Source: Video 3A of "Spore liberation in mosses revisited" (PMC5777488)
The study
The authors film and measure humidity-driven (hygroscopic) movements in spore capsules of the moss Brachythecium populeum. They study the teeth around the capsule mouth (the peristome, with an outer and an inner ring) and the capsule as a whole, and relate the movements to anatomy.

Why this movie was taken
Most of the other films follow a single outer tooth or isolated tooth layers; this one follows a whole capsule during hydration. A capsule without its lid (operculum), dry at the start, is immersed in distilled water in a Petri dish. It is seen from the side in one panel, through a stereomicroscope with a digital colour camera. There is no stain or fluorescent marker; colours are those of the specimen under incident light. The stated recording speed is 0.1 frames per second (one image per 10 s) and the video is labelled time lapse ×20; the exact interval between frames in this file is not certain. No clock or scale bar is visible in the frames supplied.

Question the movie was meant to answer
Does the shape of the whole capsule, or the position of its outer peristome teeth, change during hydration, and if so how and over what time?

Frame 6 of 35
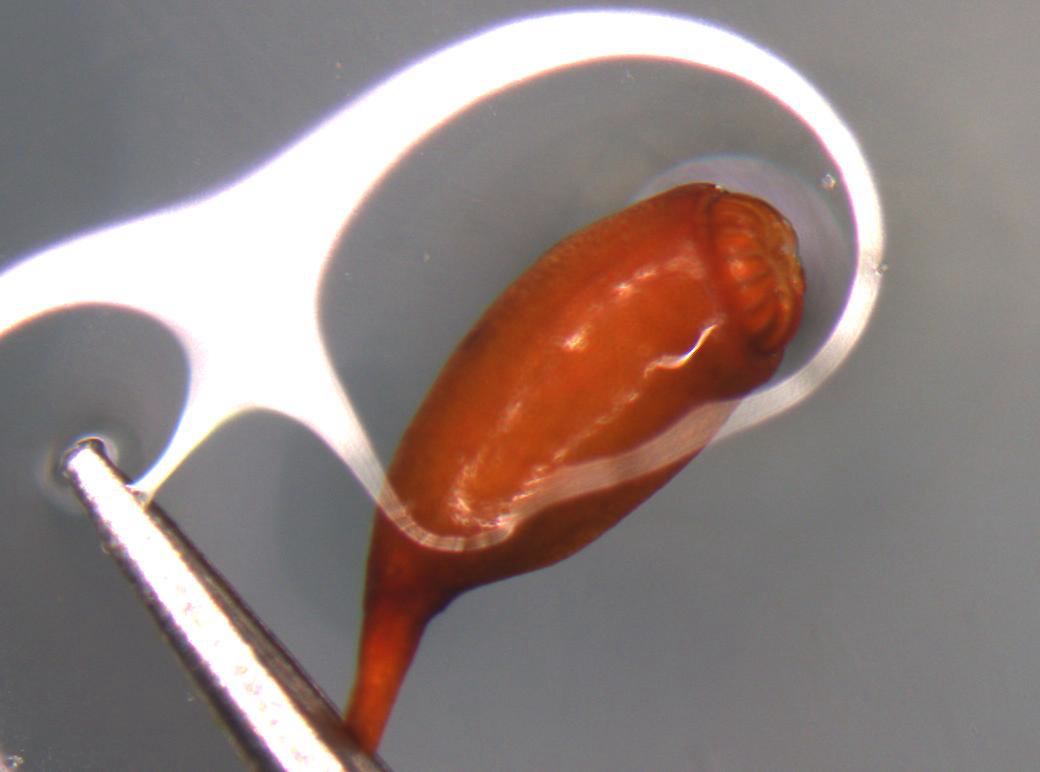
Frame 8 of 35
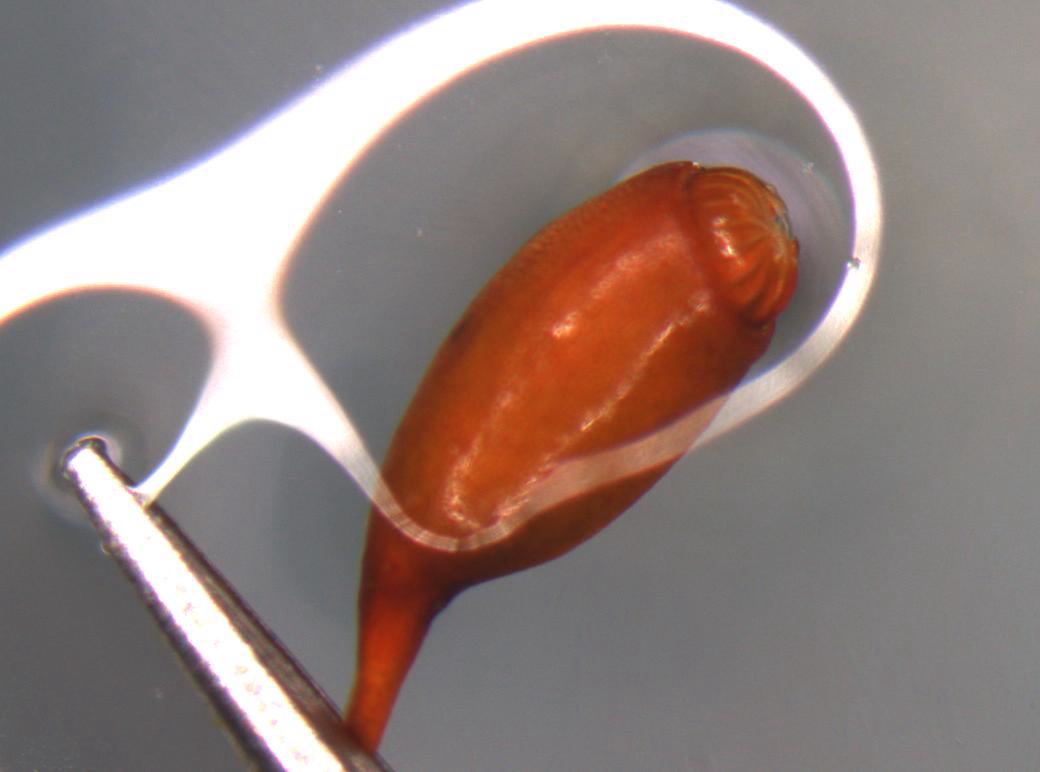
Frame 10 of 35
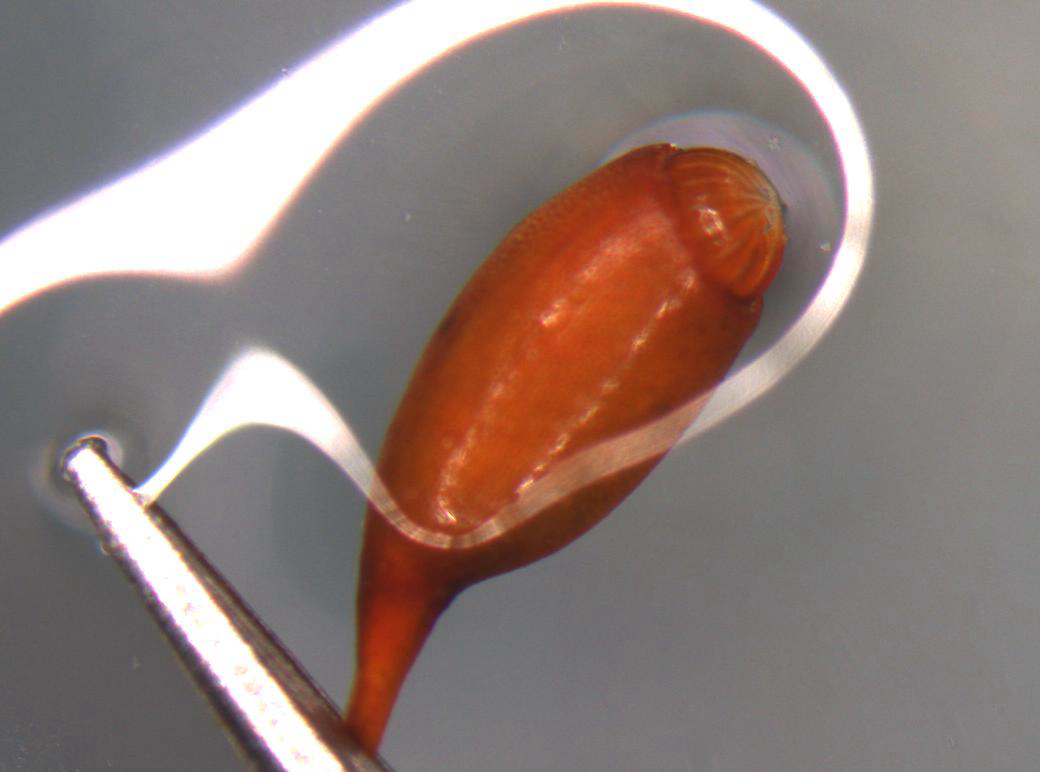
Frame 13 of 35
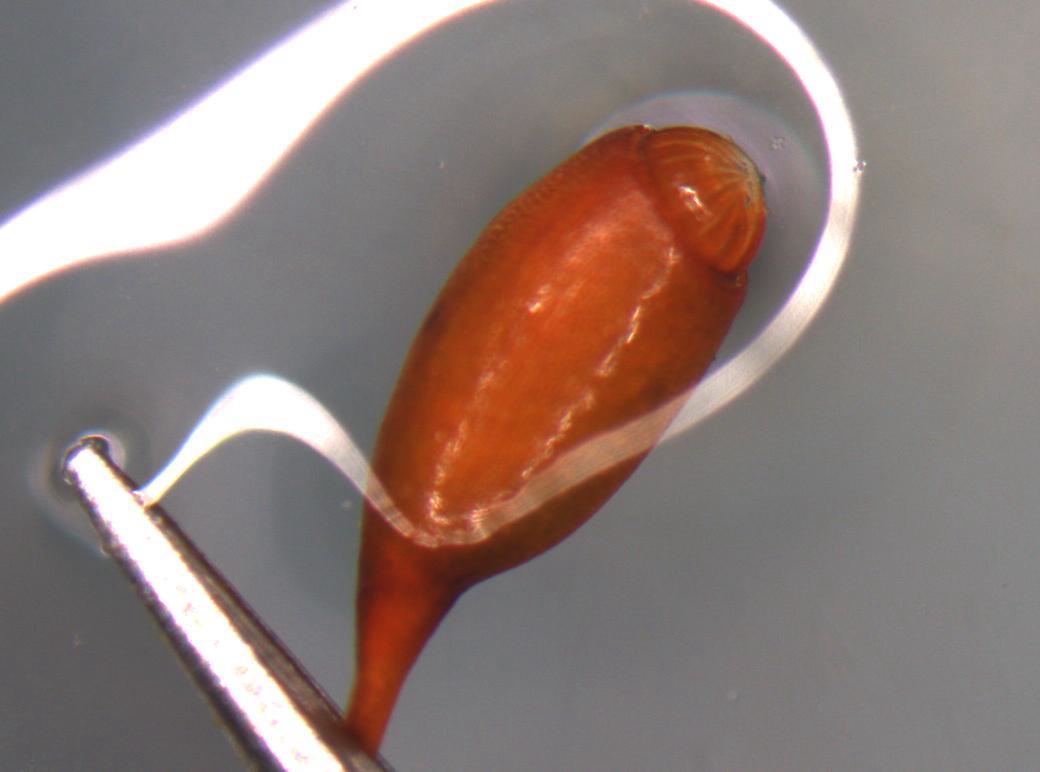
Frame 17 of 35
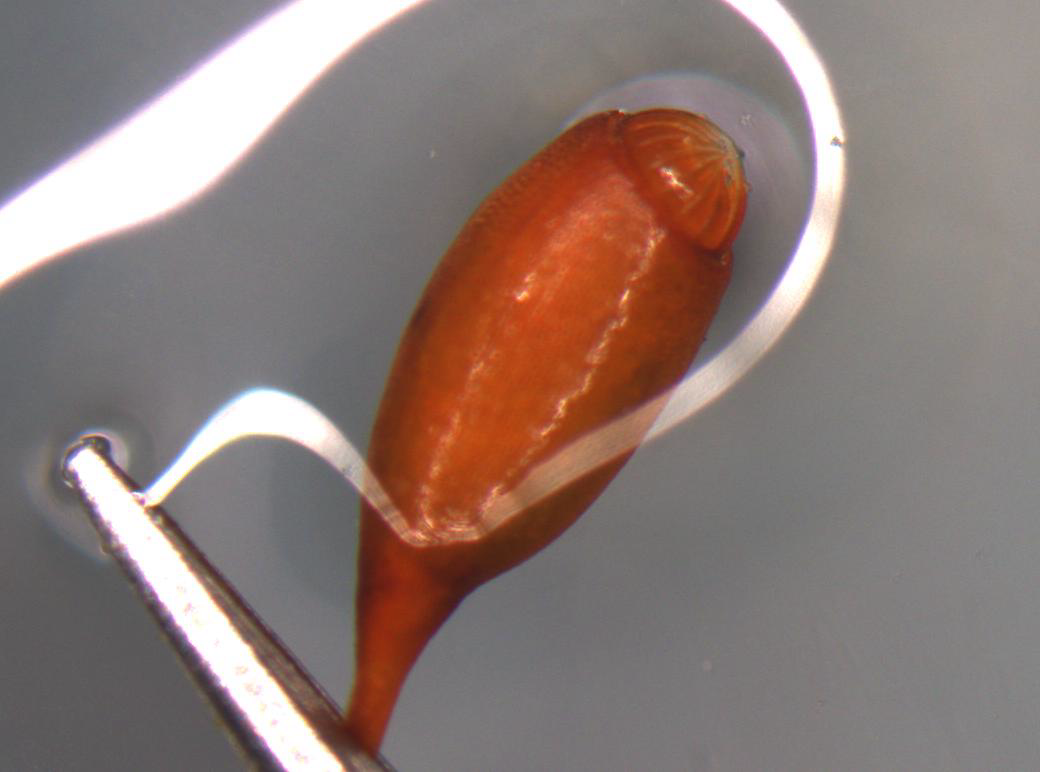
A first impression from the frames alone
The neck swells on one side after the urn is nearly full, like a slow hinge. Seen: the sharp notch where the concave flank meets the neck opens into a smooth cone. The upper neck widens by about 30% from frame 6 to 27 (my notes), almost all on that side, while urn girth changes little after about frame 8. Neck widening and swing fade together. Inference: tissue on the concave side swells or unfolds more than the opposite side and acts as a wedge that straightens the capsule. Known: the base of many moss capsules carries stomata and spongy, air-filled tissue. Inference: trapped air there could explain why this region fills last. The notes show correlation, not proof that the neck drives the swing.

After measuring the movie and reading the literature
Wetted moss capsule straightens at its widening neck
In one filmed wetting, a moss capsule's neck went on widening, mostly on the inside of its bend, while the capsule swung about 14 degrees straighter after its body had nearly stopped thickening, but one drying film did not show the bend returning.

A moss capsule straightens on its stalk (seta) when wetted. Does its neck swell late and on one side, and does that move the capsule? The decisive tests, wetting neck or urn alone and filming marked flanks from two sides, cannot be run here. The one reversal test available, drying, went against a one-sided hinge (0 of 1).

In the single wetting (1 of 1), much of the description holds. Girth is 265 px at frame 8 and 274 at the end, yet the urn swings from 48.5 to 62.5 degrees by frame 27 over a steady seta, the bend closing from 26 to 13 degrees. The middle of the urn stays straight, so the bend opens at its base. The upper neck widens 23-38% from frame 6, but only 11-27% from frame 8. At those levels the concave side supplies 68-88% after frame 8; lower in the neck there is no clear side. The concave flank lengthens 6%, the convex 1%. Turning the frame-8 outline rigidly does not reproduce the widening, and the mouth pattern moves with the outline, leaving about a degree of roll.

Several results limit the claim. The urn is not clearly full at frame 8: its projected area still grows 8% and its length 5%, and the wet capsule in the drying movie is thicker (323 px). The bend first rose from 19 degrees dry to about 30, so part of the notch is a passing effect of wetting. The highest neck level lags the swing (half-times frame 17 against 12), which suits a neck being reshaped as well as one that pushes. A meniscus lies across the capsule and could pull on a softened neck.

In drying, girth falls from 323 to 277 px with urn direction unchanged, and the neck then roughly halves in width. But the bend ends smaller, 6-8 degrees against 13, the seta itself turns, and which flank shrinks depends on the interval.

So late, uneven neck expansion accompanying straightening is seen in one capsule from one angle. Cause, tissue mechanism and trapped air are untested. The paper reports erection and plots only mid-urn diameter; Fig. 5 and Fig. 7 add nothing on the neck. The nearest paper I opened describes neck constriction on drying in Atrichum (PMC7270291). What is left as new is the side and timing of neck re-expansion in one wetting.

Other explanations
(a) Capillary or buoyancy torque on a softened neck, about 0.25. For: a meniscus lies across the capsule base and its bridge breaks at frames 9-10, during the swing; 3B, without immersion, does not reverse the bend. Against: smooth swing before and after; torque alone does not explain the widening. Not excluded.
(b) Urn base or urn wall still expanding, neck passively reshaped, about 0.25. For: urn area +8% and length +5% after frame 8; the highest neck level (half-time frame 17) lags the angle (12); 3B wet girth is larger. Against: mid-urn stays straight; girth nearly flat. Not excluded.
(c) Tilt in depth, about 0.1. For: apparent length still grows 5%. Against: the two flanks lengthen unequally. Not tested.
(d) Roll about the long axis, about 0.05. Against: mouth pattern moves with the outline. Weakest for frames 6-8.
(e) Pure in-plane rotation counted as widening, below 0.05: rejected.
(f) Segmentation, meniscus or repeated frames, below 0.03: result stable over 3 thresholds and 4 axes; no duplicates.
Values are judgements and the driver rivals (a) and (b) can coexist with a neck contribution.

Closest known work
PMC5777488 (opened): the same movie; erection with volume increase and mid-urn diameter. Left as new: neck width over time, its unequal sides, and its timing against girth and angle, in one capsule.
PMC7270291 (opened), nearest independent paper: drying of the fluid-filled space compresses urn and neck; Atrichum shows 'constriction of the neck at the capsule base'. Same: neck shrinks on drying. Differs: no rewetting, bending, sidedness or kinetics.
PMC10656297 (opened, word search only): peristome movement; no match for seta, apophysis or capsule shape.
PMC6303758 (opened, word search only): humidity thresholds of peristome movement; nothing on the capsule neck found.
PMC5056167 (sesame capsule) and PMC9284161 (pine cone scale), abstracts in search results only: bending by unequal swelling of tissues in other plants.
Older bryology outside the open collection was not searchable.

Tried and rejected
Whole-mask angle: biased by teeth and water bead; replaced by a mid-urn fit, still disturbed in 3A frames 1-2 and in 3B from about frame 45. Contour-path flank lengths: bad end points, discarded for edge polylines, whose convex values still wobble by about 7 px. A check failed; the first mouth registration in a check failed and was redone in a check. Single reference direction of 82 deg (measured seta 75): checked over 68-88 deg, upper-neck result holds. Fixed-frame sidedness in 3B: replaced by a moving seta frame, result mixed. 3B as mirror image of 3A: rejected for bend, accepted for neck width. Neck brightness as a sign of air: inconclusive. 'Almost all on the concave side' and '30% after the urn is full': narrowed.

